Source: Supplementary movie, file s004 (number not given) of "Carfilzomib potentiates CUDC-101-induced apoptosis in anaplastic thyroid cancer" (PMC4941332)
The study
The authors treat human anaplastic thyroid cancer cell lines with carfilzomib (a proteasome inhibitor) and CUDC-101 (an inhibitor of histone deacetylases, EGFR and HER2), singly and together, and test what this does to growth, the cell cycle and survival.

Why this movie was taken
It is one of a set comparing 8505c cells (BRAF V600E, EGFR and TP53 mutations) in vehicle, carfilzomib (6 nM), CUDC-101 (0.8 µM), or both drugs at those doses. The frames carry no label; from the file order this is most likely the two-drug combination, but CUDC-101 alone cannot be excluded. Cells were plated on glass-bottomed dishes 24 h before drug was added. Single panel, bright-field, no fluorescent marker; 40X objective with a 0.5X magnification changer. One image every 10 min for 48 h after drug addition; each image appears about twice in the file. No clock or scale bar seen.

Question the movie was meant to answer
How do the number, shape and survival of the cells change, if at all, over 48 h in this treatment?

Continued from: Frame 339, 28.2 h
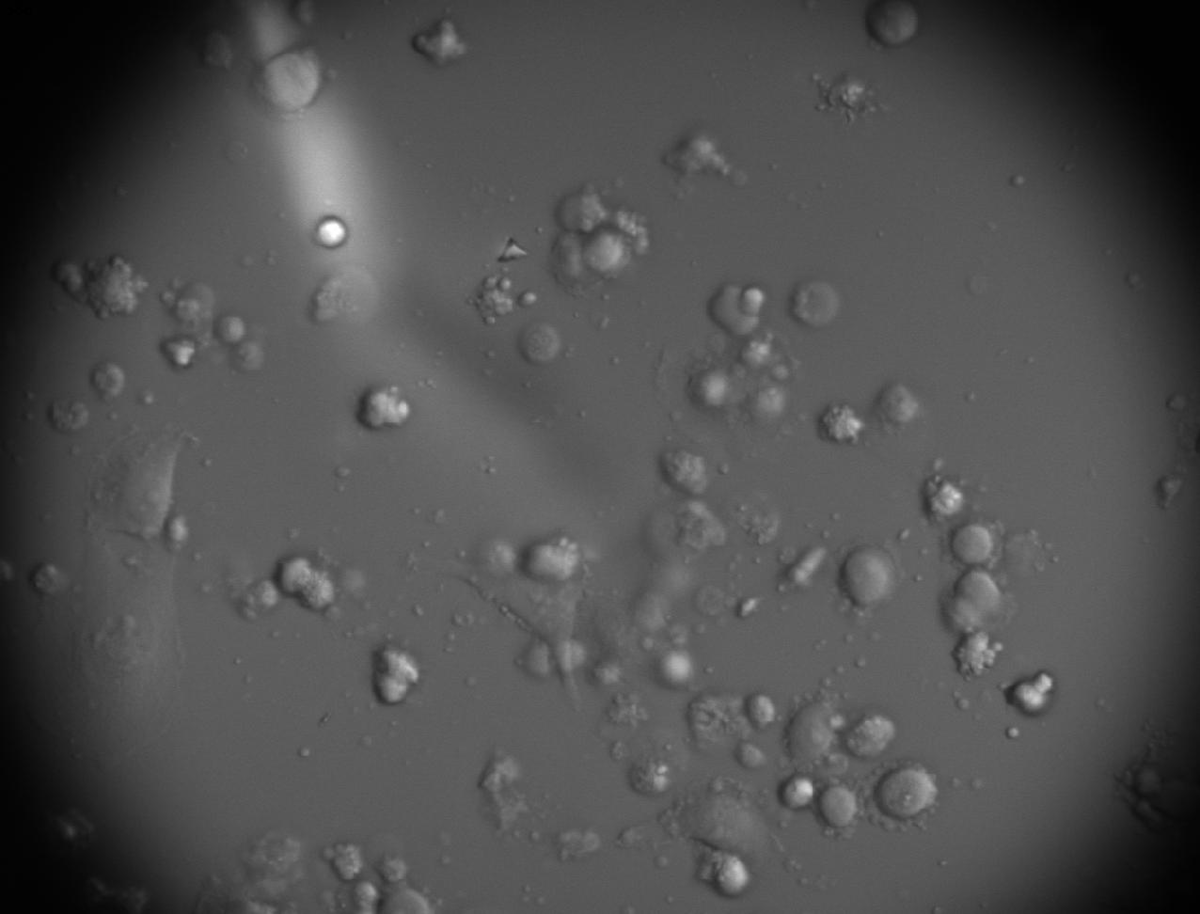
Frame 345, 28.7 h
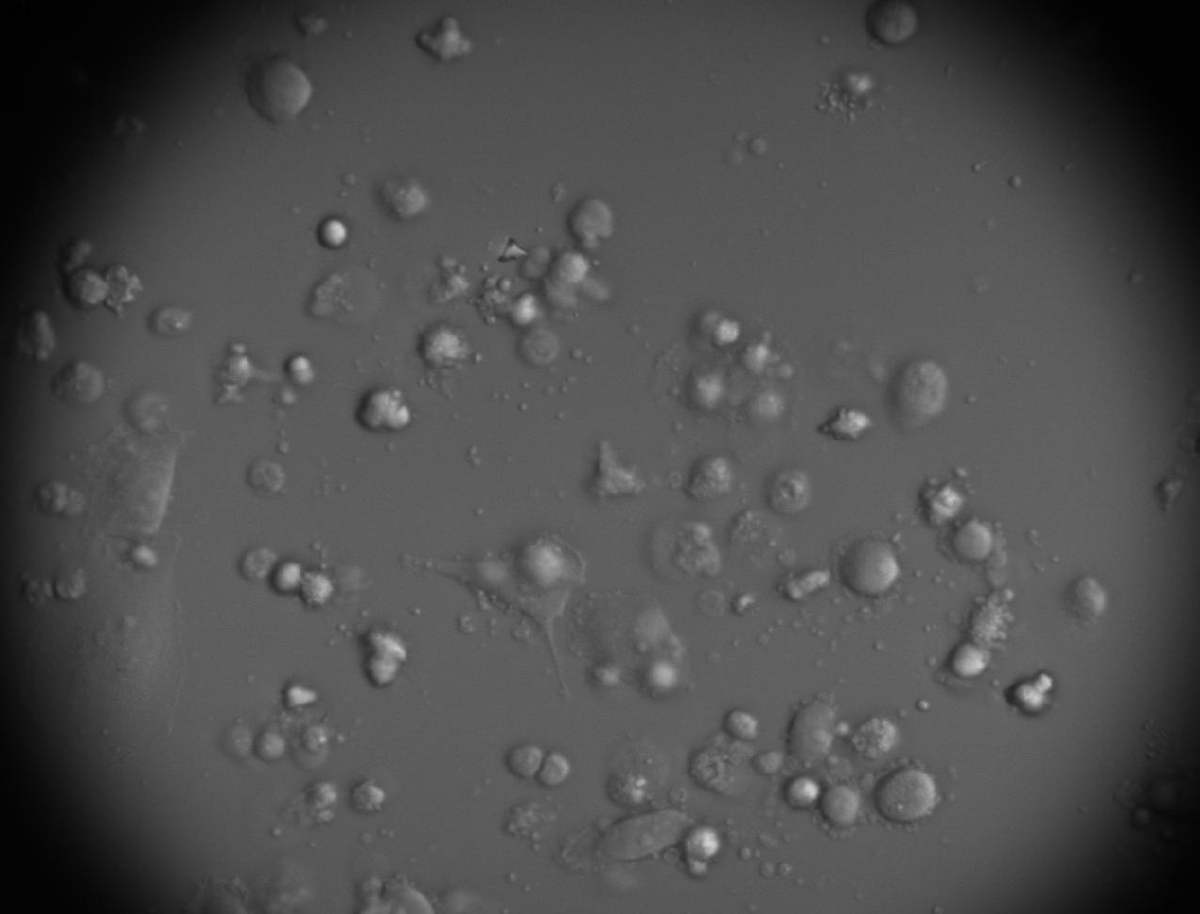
The cell near the bottom edge, whose attachment was uncertain, now proves to be remodelling its shape. Its broad domed body becomes angular by 28.4 h, then narrows by 28.7 h into a smooth spindle with a thin skirt of membrane at one end. Actomyosin is probably pulling in its margins. With no blebbing yet, this could be repolarisation or, as in earlier cells here, contraction before death.

The central spindle keeps its taut edge, long process and drawn-out lower tail, while the left crescent-shaped cell and thin disc also persist, so these cells are still adherent.

The rounded cells in the upper-centre cluster held together until 28.6 h, then separated by 28.7 h, probably as residual tethers failed. An angular body now in the centre drifted from the upper group and lodged there; it did not respread. The touching pair left of the lower group also drifted in, so I see no division or clear new death.

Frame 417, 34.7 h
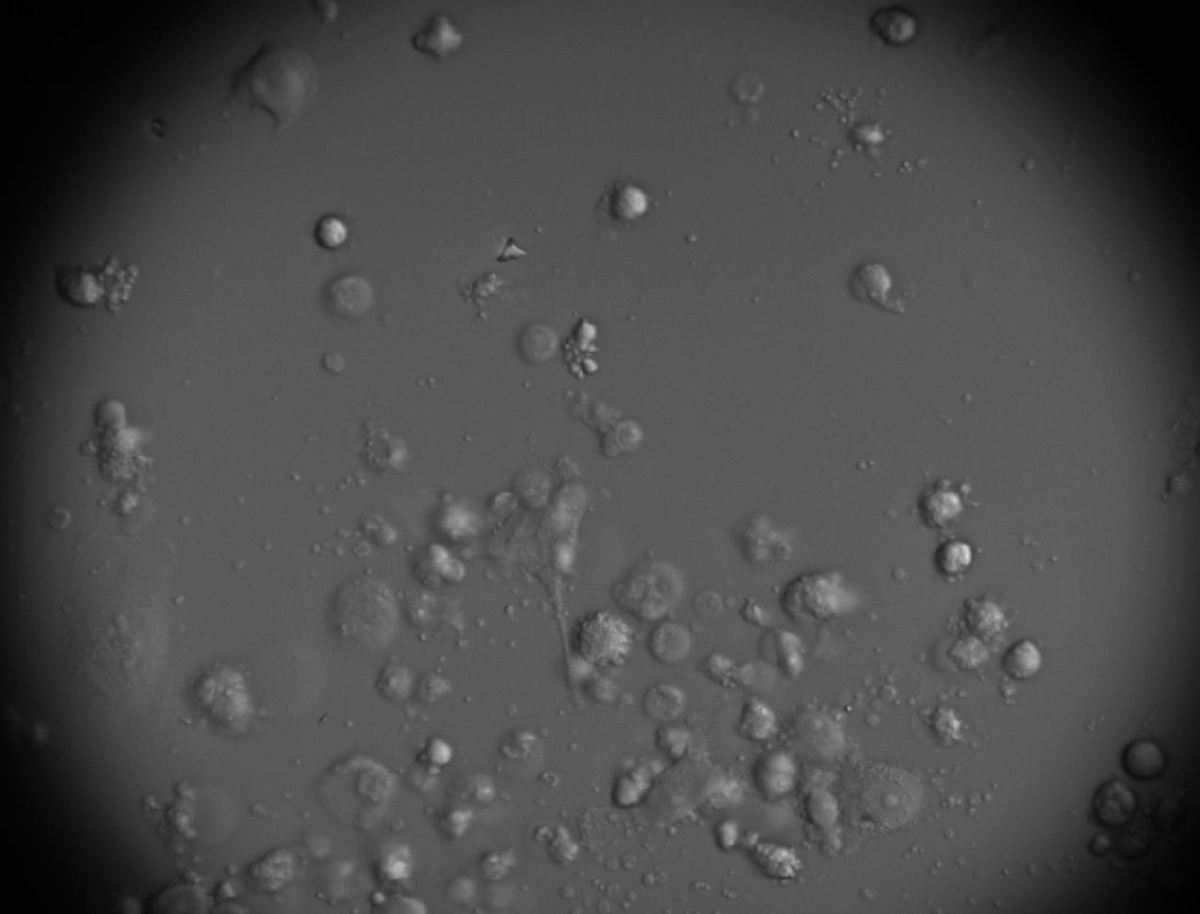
Most remaining attached cells are failing, but a few still move. The cell near the bottom edge resolves its earlier ambiguity: it broadened, narrowed, extended again by 31.7 h, then moved into the lower group by 32.7 h, leaving a beaded trail that is probably retraction fibre. It was therefore migrating, though loose bodies obscure its later fate.

Collapse stays abrupt. The crescent-shaped cell at the left was still spread at 30.7 h and a blebbed ball by 30.8 h, while the thin disc below it stayed flat. A flat cell beside the central spindle, long overlain by loose bodies, held until 33.4 h, contracted by 33.5 h and was blebbed by about 33.6 h. A large smooth sphere in the right-hand group also burst into blebs at about 33.3 h, so prolonged rounding there ended in death. The central spindle lost its long side process and looks narrower but remains anchored by its lower tail, consistent with partial adhesion failure, though corpses cover much of it.

A long-rounded cell at lower right spread from about 32.8 h into a broad, granular disc, with a visible nucleus by 34 h. Respreading without division or necrotic flattening could explain this. No convincing division appears.

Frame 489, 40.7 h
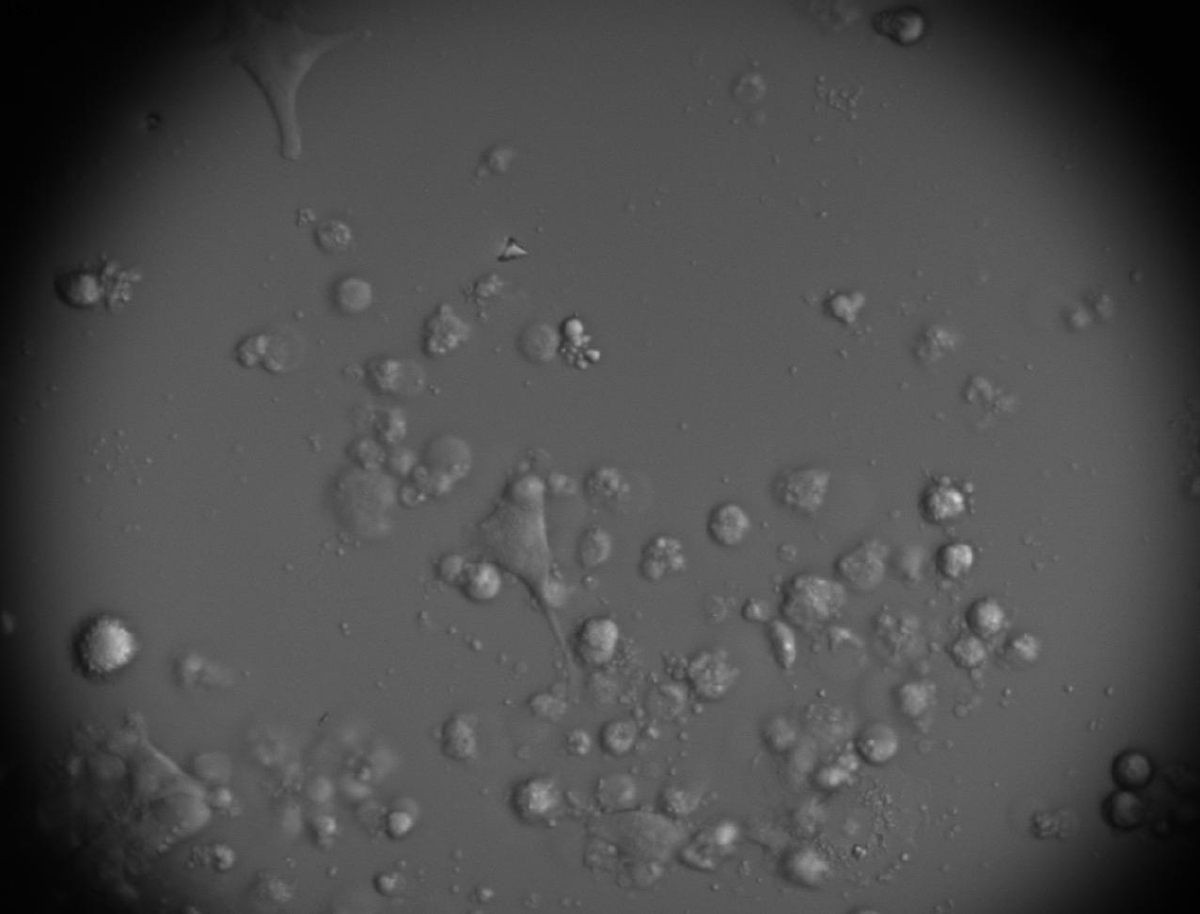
A few attached cells are proving durable even as death continues around them. The central spindle, partly hidden by corpses to about 37 h, shows as a broad triangle by 38.5 h and keeps its anchored lower tail, so the narrowing I read as partial adhesion failure was reversible or partly due to corpses lying over it. The rounded cell near the top edge becomes polygonal by about 36 h, flattens by 37.2 h and by 40.7 h has drawn out long, smooth processes, which probably requires working actin and new adhesions. In the lower group, a spread cell stretches and then shortens farther left, suggesting crawling.

The thin left-edge disc stays flat to 38.5 h, then pulls in its margins over about an hour, trailing a tail, to become a large smooth sphere by 39.6 h. It stays smooth for about another hour and erupts in small blebs between 40.6 and 40.7 h. The disc had therefore remained alive; mitotic entry is possible, but abrupt blebbing without daughters favours death after rounding.

The granular lower-right disc fades, leaving scattered granules, which favours necrotic flattening over respreading, though loose bodies obscure it. I see no convincing division.

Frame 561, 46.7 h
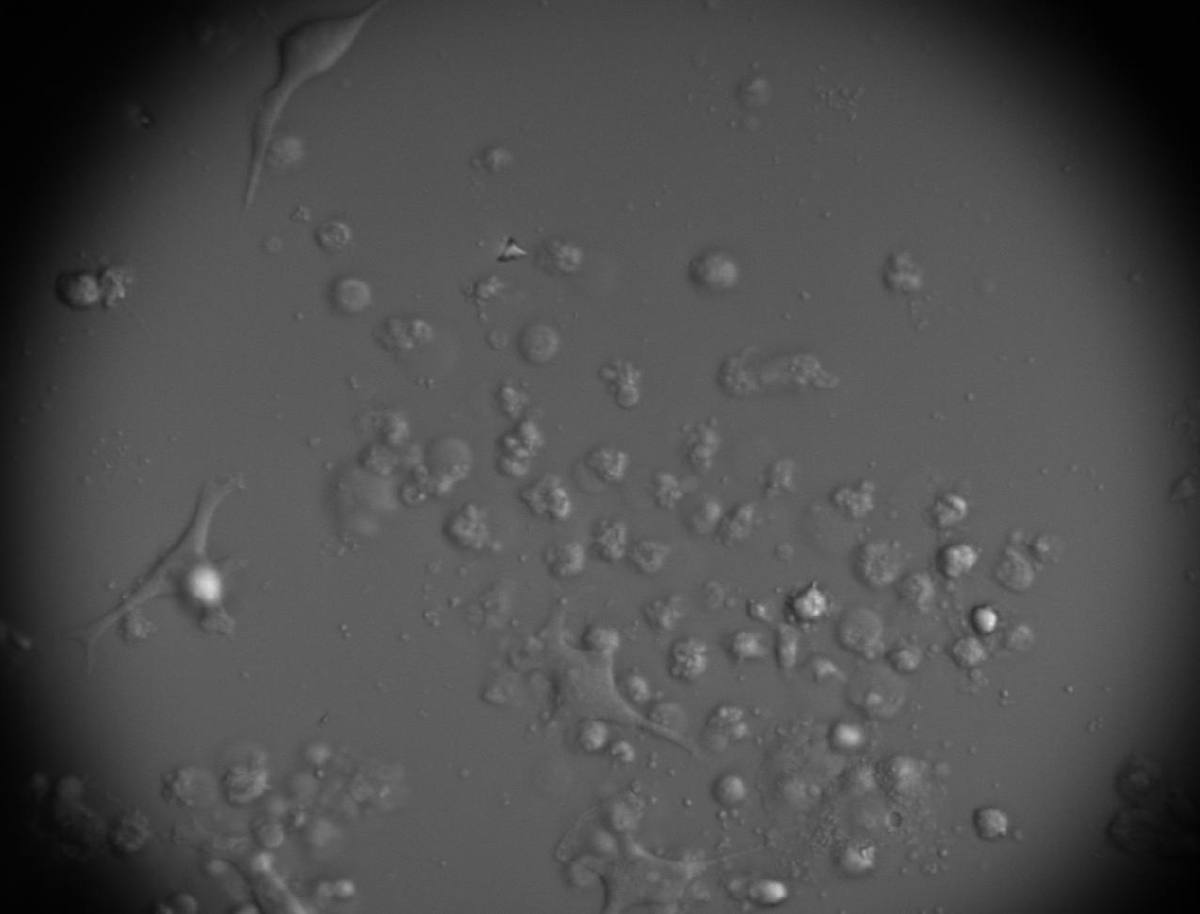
A small surviving population is still motile late in treatment, so its actin and adhesion machinery works even though growth appears to have stopped. The central spindle crawls several tens of micrometres, probably, down among the corpses, giving up its old lower tail and becoming a flat, many-pointed cell; its attachment was therefore being remodelled, not merely holding.

A spread cell, probably the one at the lower left, reaches the rounded former disc by 41.7 h, slides beneath or against it, then thins into a spindle by 45.7-46.7 h. The sphere moves with it, staying compact and without daughters, which favours death or arrest over completed mitosis. The survivor is probably dragging an adherent corpse; engulfment is possible but not shown.

The upper cell changes from multipolar to slender by 43.7 h and keeps a long tail. I see no new collapse among these survivors and no convincing division, while blebbed corpses keep redistributing. Whether survivors resist the drug or are simply slower to die is unresolved.

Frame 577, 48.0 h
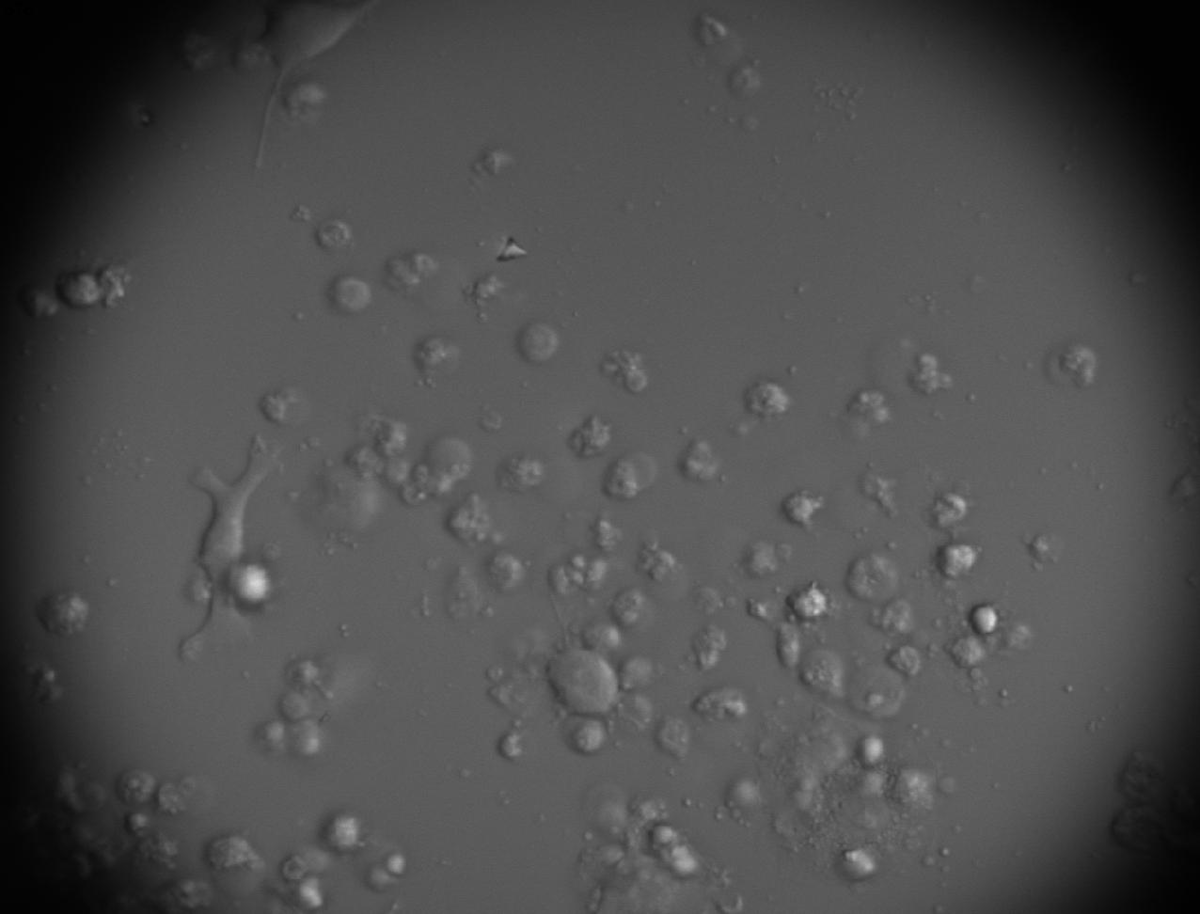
The last survivors diverge again. The many-pointed former central spindle gives up its spread form: it shortens its arms by 47.1 h, becomes a compact polygon by 47.3 h and is a large, smooth oval by 48.0 h, with thin fibres still radiating to the substrate. Cortical actomyosin probably tightened while retraction fibres kept it tethered. This fits mitotic entry, but smooth rounding has also preceded blebbing here, and the movie ends before either outcome.

The survivor beside the bright sphere withdraws its long lower tail by about 47.3 h and forks its upper end, so it is still remodelling adhesions. The upper cell moves toward the field edge, trailing a thinner tail. A flat cell at the bottom edge becomes lumpy after 47.6 h, perhaps blebbing, though corpses overlie it.

By 48 h, blebbed or rounded bodies far outnumber spread cells, and early divisions produced no lasting expansion. In the three companion movies of the set most cells are still spread at 48 h, so this loss is not general to these cultures; assigning it to a named drug still needs the labels.

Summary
These 8505c cells began as a mostly spread, migratory group, held to the dish by adhesions and shaped by actin protrusion and actomyosin tension. Early on some still divided, cleaving at about 0.4, 1.6, 2.3, 7.8 and 8.7 h. The daughters of the last two blebbed or respread poorly, and two other long-rounded cells broke into blebbing lobes at 13-14.5 h. By 12 h many cells had withdrawn lamellipodia and lost neighbours. From about 13 h death outpaced division: spread cells held their shape, then became clusters of blebs, sometimes within about 5 min, as expected if slowly accumulated stress triggers caspases and ROCK1-driven contraction (PMC8087448). Most of the sheet had gone by 20.8 h. Corpses then compacted, blistered or detached and drifted among a few adherent survivors. Several survivors failed later, at 26-28, 30.8, 33.5 and 40.7 h, while others regained spread shapes and crawled until 46.7 h. At 48.0 h a forked cell and a tailed cell near the top remain extended, and the former central spindle is a smooth oval.

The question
Within this treatment the answer is clear: the 0.0 h frame shows dozens of spread cells, 20.8 h a mixture of spread, rounded and blebbed cells, and 48.0 h only a few extended cells among many rounded or blebbed bodies. Viable-looking number falls, shape shifts from flat to contracted, and survival is poor despite early divisions. The companion movies differ: two grow to a nearly continuous sheet, and a third holds many spread, stretched cells with thin processes and some debris. Only this one loses almost all its spread cells, which supports treatment as the cause and, with the file order, the two-drug combination. CUDC-101 alone can induce caspase activity in 8505c cells (PMC4496203), so the identity is still an inference, and one unlabelled field per condition cannot test synergy. Drifting bodies prevent an exact count, and without a viability marker some rounded cells cannot be classified. Successive images are all different, so they are about 5 min apart if the file spans 48 h; if the interval was really 10 min, all times here would double.

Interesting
First, several cells rounded and respread without dividing, then blebbed; others collapsed directly from a spread state; a few stayed round for hours and broke into lobes. Death may not require mitotic arrest, and recovered shape does not predict survival. I am fairly confident of the sequences, less of the mechanism. Test with a chromatin label, a FUCCI cell-cycle reporter and a live caspase-3/7 reporter, with and without a caspase inhibitor.

Second, a few cells still crawled between 40.7 and 46.7 h. Motility is clear; lasting resistance is uncertain. They could have weaker target inhibition, lower apoptotic priming or simply slower death. Follow them beyond 48 h, with proteasome-activity and histone-acetylation readouts, then test regrowth after washout and rechallenge.

Third, a survivor met the rounded former disc by 41.7 h and moved with it, and a bright sphere still lies against it at 48.0 h. The disc had blebbed at 40.7 h, so it was probably already dying. Adhesion and dragging are likelier than engulfment, but bright-field cannot separate them. Test with membrane labels, a pH-sensitive corpse dye and confocal sections.

